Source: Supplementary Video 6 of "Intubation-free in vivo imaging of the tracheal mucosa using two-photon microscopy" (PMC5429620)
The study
The authors built an imaging window that steadies the trachea of a living, anaesthetised, spontaneously breathing mouse from the side, without a tube inside it, and compare this setup with their earlier one, in which an endotracheal tube holds the trachea still.

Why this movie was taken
It is the first of two example comparisons of intraepithelial dendritic cells (IE-DCs) in the two setups. The mice are CD11c-EYFP reporters; yellow marks CD11c-EYFP+ dendritic cells in the tracheal epithelium. Left panel: non-intubated setup; right panel: intubated setup. Each panel centres on one IE-DC; other yellow objects may enter the field and are not individually identified. Imaging is two-photon, from repeated Z-stacks. The printed clock runs from 0 to 1 h 28 min over 89 frames, about 1 min apart. The scale bars differ: 20 µm on the left, 40 µm on the right, so sizes cannot be compared directly by eye.

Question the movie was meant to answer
How do the shape and the extensions of an IE-DC behave over time in each setup, and is there any difference between the two?

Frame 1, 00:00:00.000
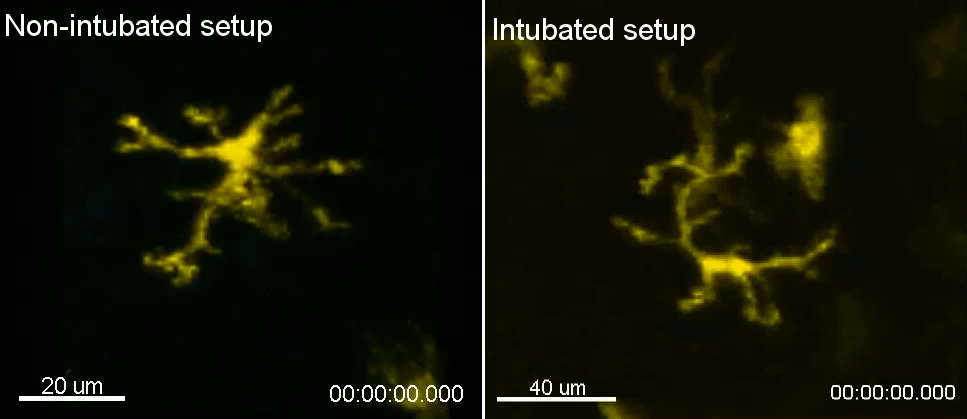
Intraepithelial dendritic cells are the resident antigen-sampling sentinels of the airway lining. In the trachea they lie flat at the base of the epithelium and spread actin-supported dendrites sideways in that plane, so a sparse population can survey a large area; in mouse trachea, such dendrites extend and retract over minutes without reaching the lumen [PMC4366375]. From other work, they take up inhaled or epithelial material, and after activation many move to draining lymph nodes to prime T cells. CD11c-driven EYFP fills the cytoplasm, so it reports cell shape rather than activation; the surrounding epithelium is unlabelled. The comparison asks whether a tube inside the trachea, which could press on or irritate the mucosa, alters how these cells hold and move their dendrites.

Both cells begin fully ramified, the form expected of a resident, surveying cell. The non-intubated cell radiates dendrites from a compact body across roughly 45 µm, several ending in forked or knobbed tips; the seemingly detached pieces probably join it through processes too thin or too dim to resolve. The intubated cell reaches about 75 µm across, with one long, curved, branching dendrite and shorter ones around its body. The faint branches beyond that long dendrite could be its own or a neighbour's. One frame cannot show motility, and differences between two individual cells cannot yet be attributed to the tube.

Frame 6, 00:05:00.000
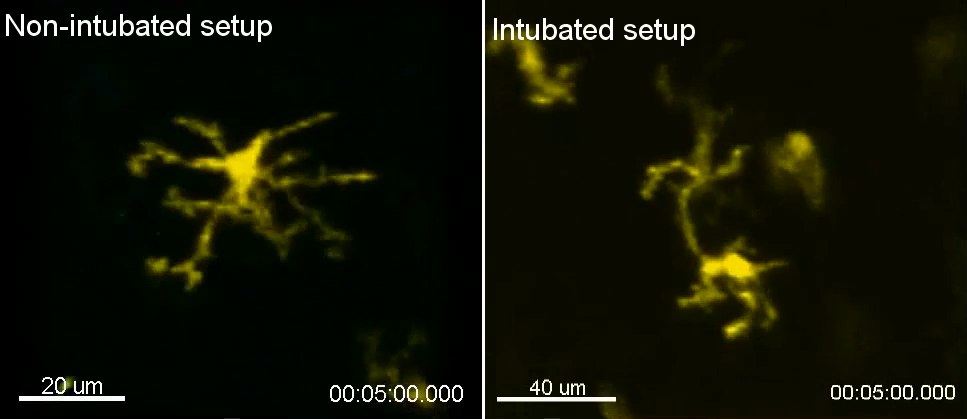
Both dendritic cells remodel their dendrites within minutes while their bodies stay put, as expected of cells that survey the epithelium by moving their dendrites rather than crawling.

In the non-intubated setup, the cell turns a forked dendrite into one long, thin process: one prong disappears while the other lengthens by several micrometres, mostly between 3 and 4 min. Other tips bend or thicken. Two pieces that looked detached now connect visibly to the cell, supporting the earlier reading.

The intubated cell mainly withdraws. Its roughly 25 µm side branch is gone by about 3 min, and the dendrite opposite shortens from 3 to 5 min, leaving a short stub. Progressive loss from the tip, while nearby dendrites stay sharp, favours true retraction over drift out of the imaged depth. The long dendrite persists and the processes beneath the body rearrange, so this is selective pruning, probably by local actin disassembly and contraction. Motility therefore occurs in both setups; five minutes cannot show a tube effect.

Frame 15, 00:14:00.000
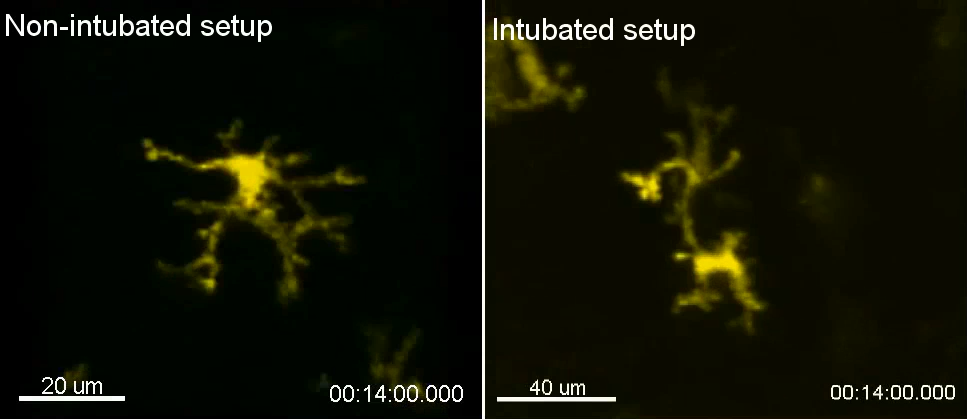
Both dendritic cells keep their bodies anchored and redistribute dendrites, pairing withdrawal on one side with growth on another, which probably lets each resample different patches along the epithelial base as actin disassembles locally and polymerises elsewhere.

In the non-intubated setup, the cell retracts its recently extended, roughly 15 µm dendrite to a stub, with much of the loss between 6 and 8 min. It straightens a hooked dendrite into a long, knob-tipped one by 11 min, and its far-side processes regroup into a downward branch by 14 min.

The intubated cell loses its remaining side spike by 8 min, but it is no longer mainly withdrawing. The hooked end of its long dendrite swings outward by about 10 µm by 11 min, then thickens into a branched tip, while short spikes come and go along the shaft.

The neighbouring dendrite-poor EYFP+ cell elongates, shifts roughly 10 µm along its thin process and fades by 14 min, probably crawling out of the imaged depth; its identity is unknown. Both setups thus support probing, with no clear difference yet.

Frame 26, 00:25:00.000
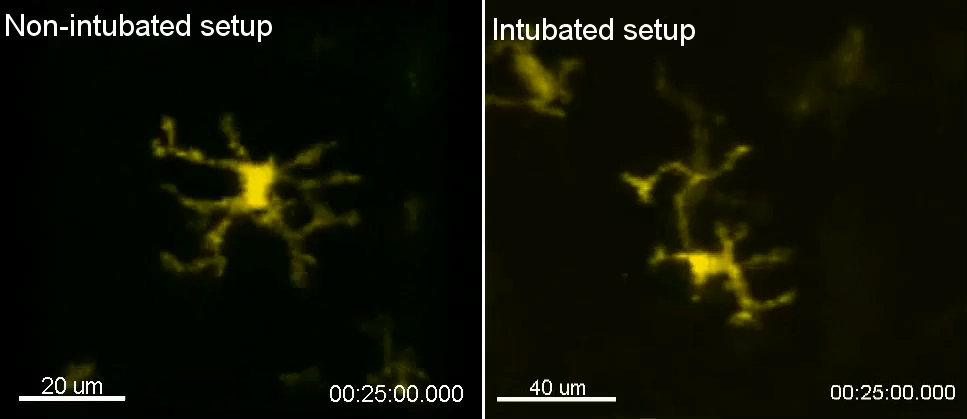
Both dendritic cells keep their sampling arbors by replacing branches, so coverage is redirected rather than lost; local actin assembly and disassembly probably drive this.

In the non-intubated setup, the cell rounds its tapered body into a compact block, whose centre shifts only about 3 µm while several distal tips hold position. One short dendrite lengthens gradually to roughly 15 µm, and the long knob-tipped one turns up a new end branch between 23 and 25 min. A blunt protrusion prominent at 21 min is gone by 23 min, so some probes last only minutes.

The intubated cell now regrows: it sends a branch sideways from its lower process by 18 min, then another of about 15 µm from its body by 21 min, while the lower process on the opposite side is lost by 25 min. The long dendrite survives but its tip slims. This weakens any reading of the early withdrawal as tube-induced collapse.

A compact, dendrite-free EYFP+ object, perhaps a passing leukocyte, appears near the non-intubated cell from 18 to 23 min, without visible contact.

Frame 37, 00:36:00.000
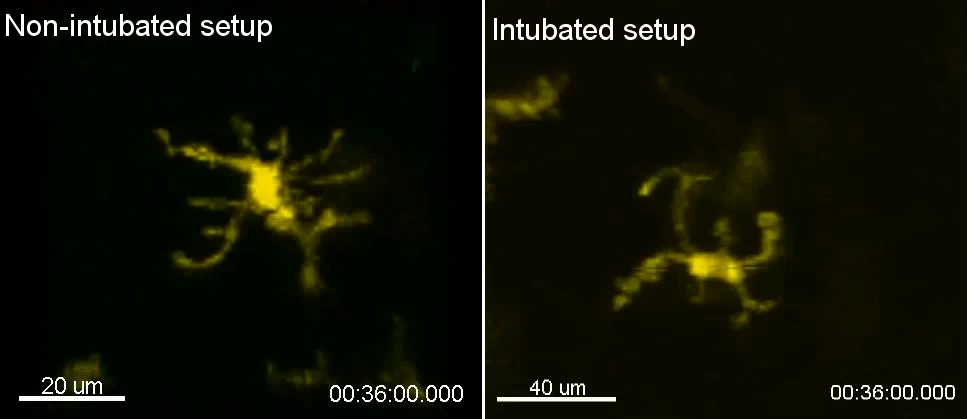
Both dendritic cells keep surveying from fixed bodies, but the intubated cell now shifts its main investment from its old long dendrite to new ones, probably through local actin growth with withdrawal elsewhere.

In the intubated setup, the cell lengthens a stub into a thick dendrite of roughly 27 µm, most of it by 29 min, while the opposite process turns upward and swells at its tip. The long dendrite's outer fork shortens by about 10 µm, mostly after 32 min; its general dimming means some of this could be depth drift. Scan streaks across the body prevent reading its widening as real.

In the non-intubated setup, the cell smooths an angular dendrite into a hook after losing its elbow spur by 30 min, then adds a side branch. Another dendrite swells near its end at 32 to 34 min and slims by 36 min.

Dim EYFP+ signal nears the intubated cell by tens of micrometres, possibly one crawling cell. Remodelling remains vigorous in both.

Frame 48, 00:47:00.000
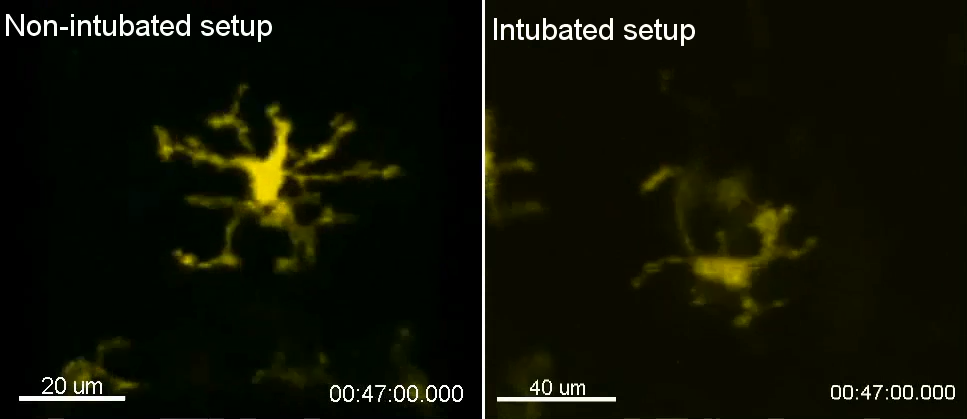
Both dendritic cells stay anchored and keep trading one sampling direction for another, probably by growing actin locally while withdrawing it elsewhere.

In the non-intubated setup, the cell gradually extends one dendrite by about 6 µm and opens a neighbouring stub into a forked branch. Between 45 and 47 min its body tapers into a thickened process, so cytoplasm probably flows into that base. On the opposite side, the downward branch shortens and the hooked dendrite becomes angular, losing its spur. A diffuse EYFP+ haze overlaps those lower branches at 38 min, lies beyond them at 40 min and then fades, perhaps a passing cell; contact cannot be judged.

In the intubated cell, the recently thickened dendrite thins and loses roughly 8 µm, mostly from 40 to 43 min, so that investment was temporary. The opposite process sprouts a fine branch by 40 min, which lengthens and bends upward, and its swollen tip broadens. General dimming at 47 min makes the long dendrite's fading uncertain. Both setups still permit active probing.

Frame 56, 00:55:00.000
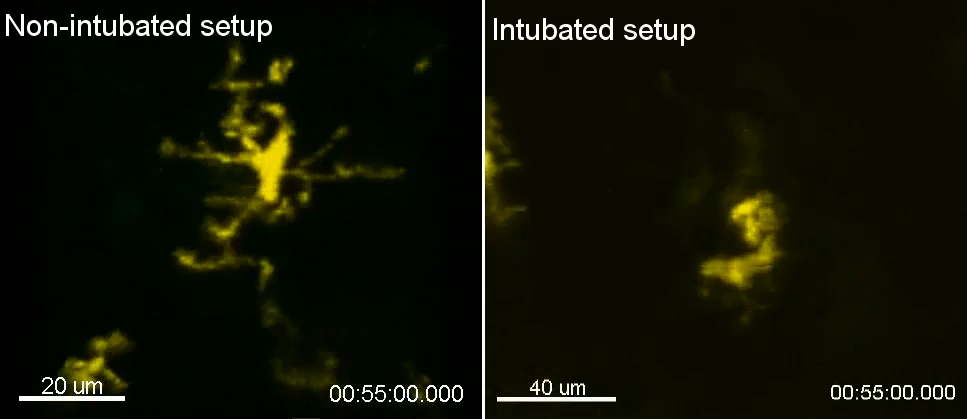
The two dendritic cells diverge for the first time: the non-intubated cell pushes its reach outward, while the intubated cell contracts into a compact form.

In the non-intubated setup, the cell builds a crossbarred dendrite about 7 µm farther out, mostly by 51 min. The hooked dendrite on its far side grows sideways and then turns away from the body by 54 min, gaining roughly 10 µm. A neighbouring downward branch withdraws by 54 min, so actin growth is again probably paired with local disassembly. Fainter EYFP+ signal continues from the new tip toward a dim object, but contact cannot be judged.

In the intubated cell, the swollen process curls inward and brightens from 50 to 52 min. The long dendrite, still intact at 52 min, loses its hooked end by 53 min, falls to a stub by 54 min and disappears by 55 min. Loss proceeds from the tip while the cell's summed EYFP signal does not fall and the neighbouring cell's brightness stays level, so cytoplasm is probably being drawn into the body, perhaps by actomyosin contraction, rather than the whole arbor slipping out of depth. A faint column appearing above the body from 53 min leaves a small depth effect possible. Nothing here reports what triggered the contraction, so tube-induced collapse is not established.

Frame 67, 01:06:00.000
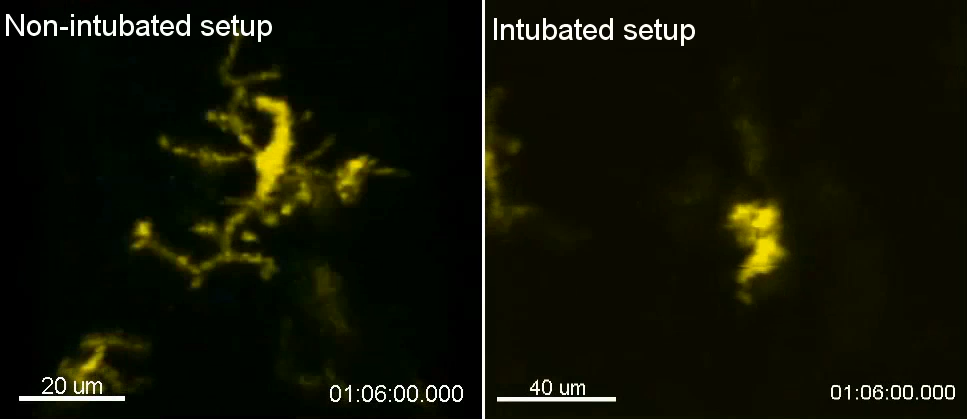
The two dendritic cells stay divergent: the non-intubated cell keeps exploring from a full arbor, while the intubated cell completes its contraction and does not regrow its long dendrite.

In the non-intubated setup, the cell lengthens its outward-turned lower dendrite by about 9 µm in steps up to 64 min, swelling and then knobbing the tip. Its body tapers into a thick, hooked process, so cytoplasm has probably flowed into what was a thin dendrite. A knobbed spur beside that process, clear at 64 min, is mostly gone by 66 min. A bright EYFP+ mass appears over the long side dendrite between 64 and 66 min and is probably an arriving cell: the authors' wider side view of the same cell (Supplementary Video 4) shows one climbing from roughly 20 µm beneath the resident to within about 15 µm over these minutes. Contact is uncertain.

The intubated cell pulls in its lower lateral process by roughly 9 µm, mostly from 57 to 59 min, and folds into a brighter, compact form. Its summed EYFP signal holds steady as its outline shrinks, and the neighbouring cell remains visible, so true contraction is likelier than depth drift. The faint column above the body could be the dim cell that approached earlier. One cell still cannot implicate the tube.

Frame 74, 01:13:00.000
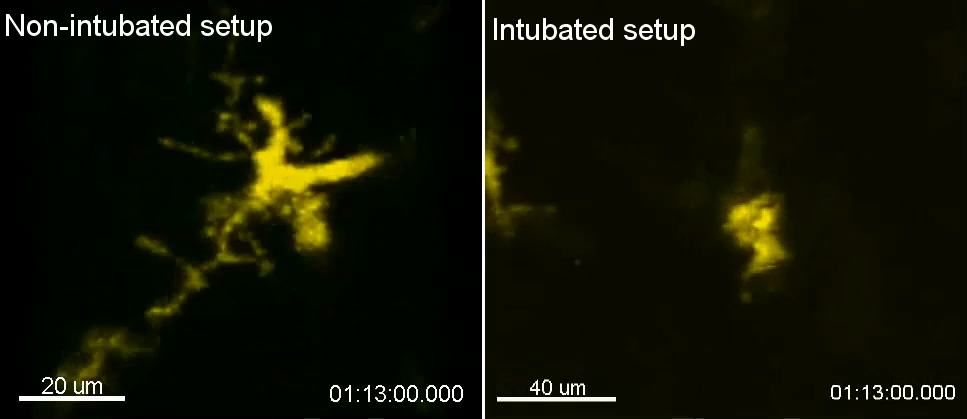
The non-intubated cell sits in a suddenly busy neighbourhood, while the intubated cell stays compact and nearly quiescent.

In the non-intubated setup, the bright EYFP+ mass by the side dendrite changes form every minute: it stretches outward by 1:10, hooks at 1:11, then looks joined to the body by 1:13 as a thick arm of about 20 µm. This is most likely a motile cell crawling beneath the resident one, because the side view in Supplementary Video 4 places the mass roughly 9 µm deeper than the resident's flat layer of dendrites; cytoplasm flowing into a dendrite is therefore unlikely. The hooked upper process slims over the same minutes. A second, hazy EYFP+ object moves up roughly 10 µm and brightens beneath the body from 1:11, probably another motile cell. The resident cell also extends its lower dendrite by about 10 µm, mostly after 1:11, toward another EYFP+ object, and the knob on the adjacent prong slims. Contact, and any exchange between these cells, is unresolved.

The intubated cell only wrinkles its outline and regrows nothing, while its neighbour keeps a visible process, which argues against a purely optical loss.

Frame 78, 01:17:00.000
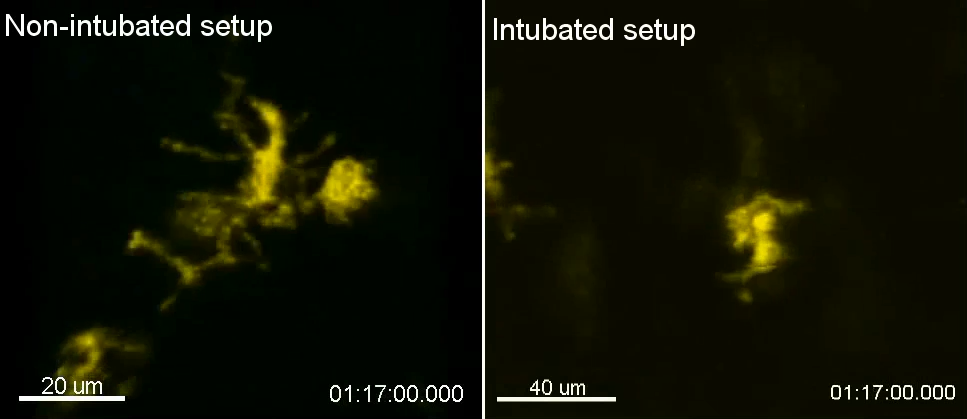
The non-intubated dendritic cell keeps its own arbor anchored while two motile EYFP+ neighbours probably part beneath it. The thick arm breaks up within a minute, leaving a thin dendrite along its path at 1:14, and a diffuse mass spreads on the body's other side. In the deeper view of Supplementary Video 4 the bright signal shifts across in the same minutes, so the cell that formed the arm has probably slid under the resident. The hazy object beside the body instead gathers into a separate, roughly 10 µm-wide cell that rounds up by 1:17, about 16 µm from the body's centre. Contact stays unresolved, because the cells overlap in this view. The resident cell's lower dendrite thins and loses its thick tip by 1:16, so its reach toward the distant EYFP+ object was temporary, while the adjacent prong develops a forked end.

The intubated cell begins to protrude again: an upper corner sharpens from 1:15 and becomes a roughly 9 µm process by 1:17, with a shorter one emerging below. Compaction therefore did not end its motility, which weakens any reading of irreversible, tube-induced collapse.

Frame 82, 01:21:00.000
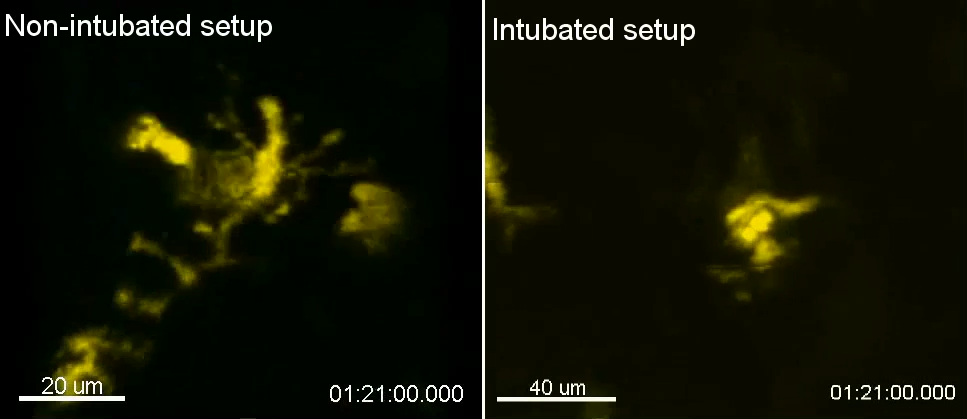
The non-intubated dendritic cell keeps its anchored arbor while motile EYFP+ neighbours probably rearrange around it. The rounded cell moves about 6 µm farther away, changing outline every minute and dimming as it goes, which supports its being a separate crawling cell. The resident cell then shows a thin process, roughly 15 µm long, reaching toward the space that cell left.

On the other side, a dense EYFP+ mass appears at 1:20 over the tip of a side dendrite and elongates by 1:21, masking the dendrite's shaft. A faint trail links it to the diffuse mass, so this is probably the cell that slid under the resident, now rising toward the resident's depth; in Supplementary Video 4 the two form one curved body. The resident's upper process loses its hook by 1:19, the crossbarred dendrite beside it loses its crossbar and dims over the same minutes, and the lower prong briefly swells at the tip.

The intubated cell lengthens its new upper process by a few micrometres and thickens it, while its lower process extends by 1:19 and then fades. Its protrusive recovery therefore persists but remains limited.

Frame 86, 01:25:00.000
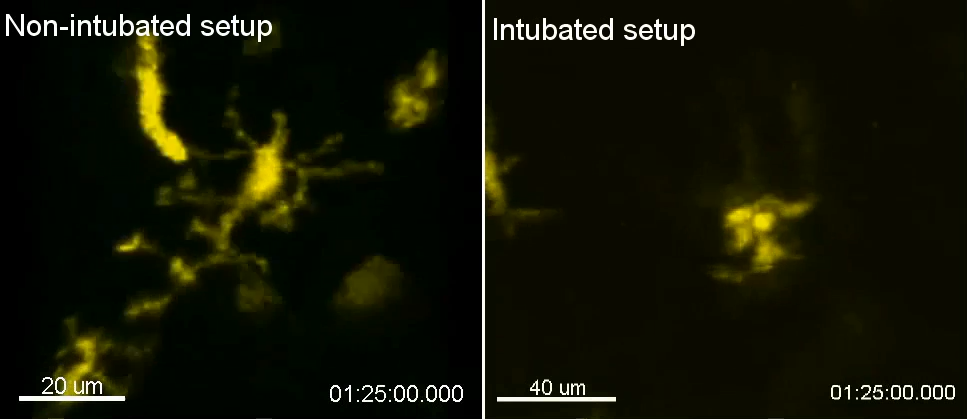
In the non-intubated setup, the dendritic cell keeps its anchored arbor while an elongated EYFP+ neighbour probably begins to crawl away from it. That neighbour pushes a narrow front outward by 1:24, then fills it by 1:25, doubling its length to about 23 µm while its rear stays beside the tip of the resident's side dendrite. This is typical of amoeboid movement. The diffuse mass between them shrinks and is gone by about 1:23, so it was probably the trailing part of the same cell, and the side dendrite's shaft is visible again from 1:22. Tip contact remains unresolved.

The resident slims its upper process and extends a fine lower branch from roughly 12 to 24 µm between 1:22 and 1:24, then loses most of it by 1:25, another brief probe. The rounded neighbour travels about 13 µm and dims, and another EYFP+ cell brightens farther out by 1:25.

The intubated cell keeps its upper process and slightly rearranges its lower ones, so its recovery persists without restoring the long dendrite.

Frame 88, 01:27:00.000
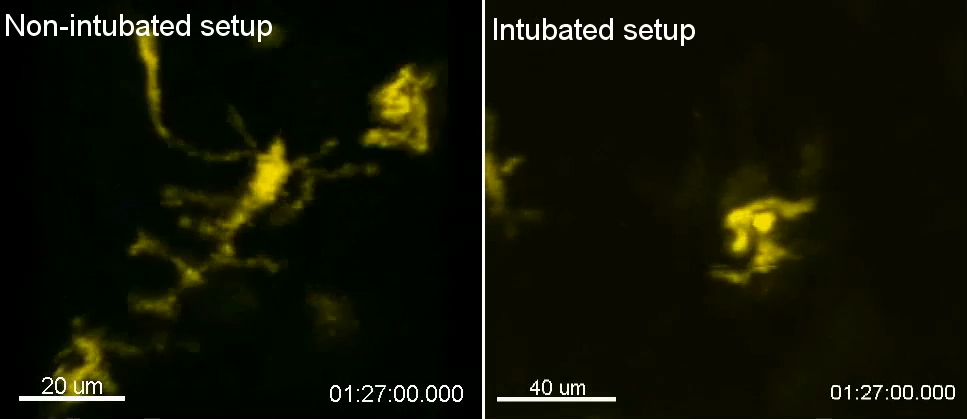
In the non-intubated setup, the elongated EYFP+ neighbour probably completes its departure. Its rear withdraws about 10 µm by 1:26, and almost all of its thick body has left the view by 1:27. Forward flow with rear contraction would explain this amoeboid speed. It leaves a smooth, curved thread running without a visible gap to the resident's side dendrite. The thread lies along the track this neighbour has just taken, where no dendrite was visible before it came, and in Supplementary Video 4 the cell's bulb still sits at the far end. It is therefore probably the neighbour's own trailing process; a resident dendrite that grew under its cover is less likely, and EYFP cannot show where one membrane ends.

The resident cell stays anchored and pulls its upper process into a short stub between 1:26 and 1:27, while the body just below it broadens; its formerly crossbarred dendrite also shortens to a spur. The outer EYFP+ cell spreads and sends a protrusion toward the resident's lateral dendrites without visible contact. The rounded neighbour shifts and dims, probably leaving the imaged depth.

The intubated cell keeps its upper process and only reshapes its body lobes, so its recovery remains limited.

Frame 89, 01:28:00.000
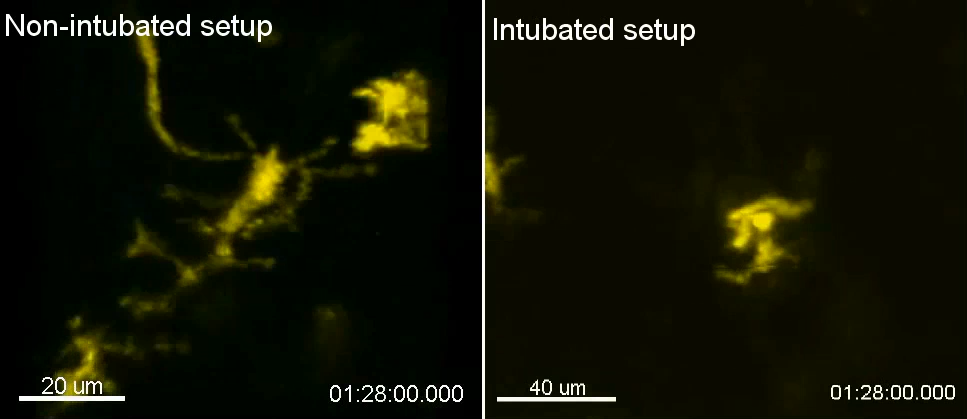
The two resident dendritic cells end the record still anchored and still remodelling. In the non-intubated setup, the outer EYFP+ cell pushes its front toward the resident, filling its lower lobe and adding a spur of about 3 µm, probably by actin-driven protrusion with cytoplasm flowing in behind. It closes to within roughly 3 µm of a dendrite tip without visible contact; its straight far side is probably the edge of the imaged volume.

The resident's body thickens along its lower half and a fine, beaded branch becomes clear beside it, so cytoplasm probably shifts downward. The curved thread persists, which fits a stable trailing process of the departed cell but cannot exclude a resident dendrite.

The intubated cell holds its upper process and changes little.

Across 88 minutes, both cells extend and retract dendrites. The intubated cell's late compaction and partial recovery are the main difference. Its EYFP signal was kept as its outline shrank, so the contraction is probably real, but one cell per setup cannot assign it to the tube.

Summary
Intraepithelial dendritic cells survey the airway lining by moving dendrites along the base of the epithelium, probably by local actin assembly and disassembly, while their bodies shift only by about 10 µm. Both cells start ramified and remodel within minutes. By 0:03 to 0:08 each has withdrawn some dendrites and grown others; individual probes last from minutes to tens of minutes, and by 0:25 both arbors persist with altered branches. The non-intubated cell stays ramified throughout, though it withdraws upper dendrites after 1:17. From 0:50 to 1:06 the intubated cell loses its long dendrite from the tip and folds into a compact form; its brightest part ends roughly 10 to 15 µm from the original body, so "anchored" holds only loosely for it. It sends out a new process of roughly 9 µm by 1:17 and keeps it to 1:28. From 1:04 motile EYFP+ cells arrive beside and beneath the non-intubated cell. One slides under it, elongates from 1:23 and has almost left by 1:27, leaving a thin curved thread. Another lies near a resident dendrite tip at 1:28.

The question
The movie answers this partly. It clearly shows that an IE-DC extends, branches and retracts dendrites in both setups: compare 0:00 with 0:25 in each panel. The two cells differ late. The intubated cell's traced arbor falls from about 250 µm at 0:00 to about 150 µm at 0:52 and about 50 µm at 1:06, then regains only some 85 µm by 1:28. The non-intubated cell's is about 185 µm at 0:00 and 200 µm at 1:03, then falls to roughly 100 to 140 µm at the end. The loss in the intubated cell is probably real contraction, since its summed signal and its neighbour's brightness hold steady. The authors read this pair as altered probing caused by intubation. Their second pair (Supplementary Video 7) points the same way: its intubated cell soon loses branches and stays a long, sparsely branched form. Their Supplementary Video 3 shows dextran leaking from vessels within an hour of imaging under intubation. This movie alone cannot say that the tube is the cause: it follows one cell per setup, and the intubated cell remodelled for about 50 minutes first. The different scales also prevent comparing motility by eye.

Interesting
First, the intubated cell compacts and then protrudes again (0:50 to 1:17). This could be a reversible change of state, perhaps before migration, or stress. I am fairly confident the shape change is real, less sure of its extent because faint signal remains around the body. Deeper stacks with a fixed structural reference, a viability dye and many cells per setup would test it.

Second, EYFP+ cells crowd the non-intubated resident from 1:04. The side view of the same cell (Supplementary Video 4) shows them about 9 to 14 µm deeper at first, so I am confident they are separate cells. They could be motile dendritic cells or macrophages interacting with it, or responding to imaging damage; contact is unresolved. Multicolour labelling and varied laser dose would help.

Third, a smooth curved thread joins the resident's side dendrite at 1:27 to 1:28. No dendrite was visible along most of its path before the neighbour came, and the wider movie shows that cell's bulb at the far end, so I favour a trailing process of the departing cell, with moderate confidence. A resident dendrite grown under its cover remains possible. Membrane labels in mosaic colours, or photoactivating one cell's cytoplasm, would decide.

